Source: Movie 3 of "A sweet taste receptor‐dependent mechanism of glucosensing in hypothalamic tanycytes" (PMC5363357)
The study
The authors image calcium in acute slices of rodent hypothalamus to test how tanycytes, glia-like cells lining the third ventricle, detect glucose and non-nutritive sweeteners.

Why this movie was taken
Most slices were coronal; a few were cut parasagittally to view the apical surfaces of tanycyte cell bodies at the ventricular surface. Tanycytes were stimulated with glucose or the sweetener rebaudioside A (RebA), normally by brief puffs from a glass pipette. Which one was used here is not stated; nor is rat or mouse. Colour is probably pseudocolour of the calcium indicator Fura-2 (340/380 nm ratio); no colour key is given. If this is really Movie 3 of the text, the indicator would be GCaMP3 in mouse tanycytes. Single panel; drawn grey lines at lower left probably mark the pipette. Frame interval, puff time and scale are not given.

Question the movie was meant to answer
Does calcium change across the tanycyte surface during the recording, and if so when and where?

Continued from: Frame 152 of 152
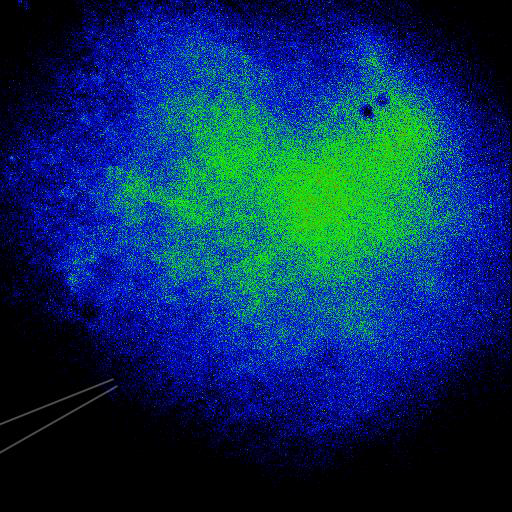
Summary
Tanycytes form a sheet lining the third ventricle and can report glucose in cerebrospinal fluid through calcium. Earlier work links this to released ATP, P2Y1 receptors (PMC6476911) and store release (PMC4511346).

Before any stimulus mark, small groups fire brief local transients (frames 1–17). Frames 22–41 replay frames 2–21, so they add no second baseline. During the glucose mark (42–59) about seven times more sheet is newly recruited per frame, still mostly as separate groups, with a far-side rise that extends ventrally over 46–48. Local events continue at 60–63 and 69. The pattern shifts by about two cell widths at 77, probably the start of a second recording.

After the RebA mark (88–101) begins, the far side rises at 91–92 and jumps at 94–95. A front then moves toward the pipette in steps: slowly over 98–101, then a leap at 103, just after the label disappears, reaching nearly 90% of the visible tissue at 104 and the pipette tip at 105. Flank cells recover over 105–114. The far side declines slowly and its dorsal part still holds more than half its rise at the end, while local groups fire through 151.

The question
Yes, calcium changes across the tanycyte surface, and the movie shows clearly when and where in frame terms. Transients are local before, during and after the glucose mark, but larger and more frequent during it. The largest change follows the RebA mark, beginning on the side away from the pipette and crossing to the dorsal, ventral and pipette-facing flanks (94–105), then declining. Frames 87, 104 and 152 show baseline, response and partial recovery.

It answers the cause only partly. Similar local firing precedes both marks, the group at the glucose mark had already begun at 41, exact puff times are unknown, there is no vehicle puff, and frame 77 breaks the comparison between stimuli. Neither the receptor nor the coupling mechanism can be identified.

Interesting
1. The collective response to RebA starts far from the pipette, and cells beside the tip are among the last to join, for about one frame at 105. With glucose, a group near the tip fired early (44–46). Far-side cells may be more sensitive, or the jet or bath flow may carry the stimulus there. The order is clear, its cause uncertain. Move the pipette, add a tracer dye to the puff and finish with ATP to test which cells can respond.

2. The wave advances unevenly: about one cell width per frame at 99–100, a pause, then about six at 103, just after one cluster ahead of it fires at 102. Released ATP or connexin-43 gap junctions may push cells over a shared threshold; which one carries tanycyte waves was still open in earlier work (PMC6275304). I am fairly sure of the direction and the leap, unsure of the trigger. Image faster, with P2Y1 antagonist, apyrase or gap-junction blocker, and puff vehicle to exclude mechanical stimulation.

3. Far-side calcium outlasts the flank response and remains well above frame 81 at the end. Continued ATP signalling, calcium entry or slow clearance could explain this; tissue movement or focus drift could contribute. Moderate confidence. Record longer, remove external calcium or add apyrase during the plateau, and track a calcium-insensitive signal.

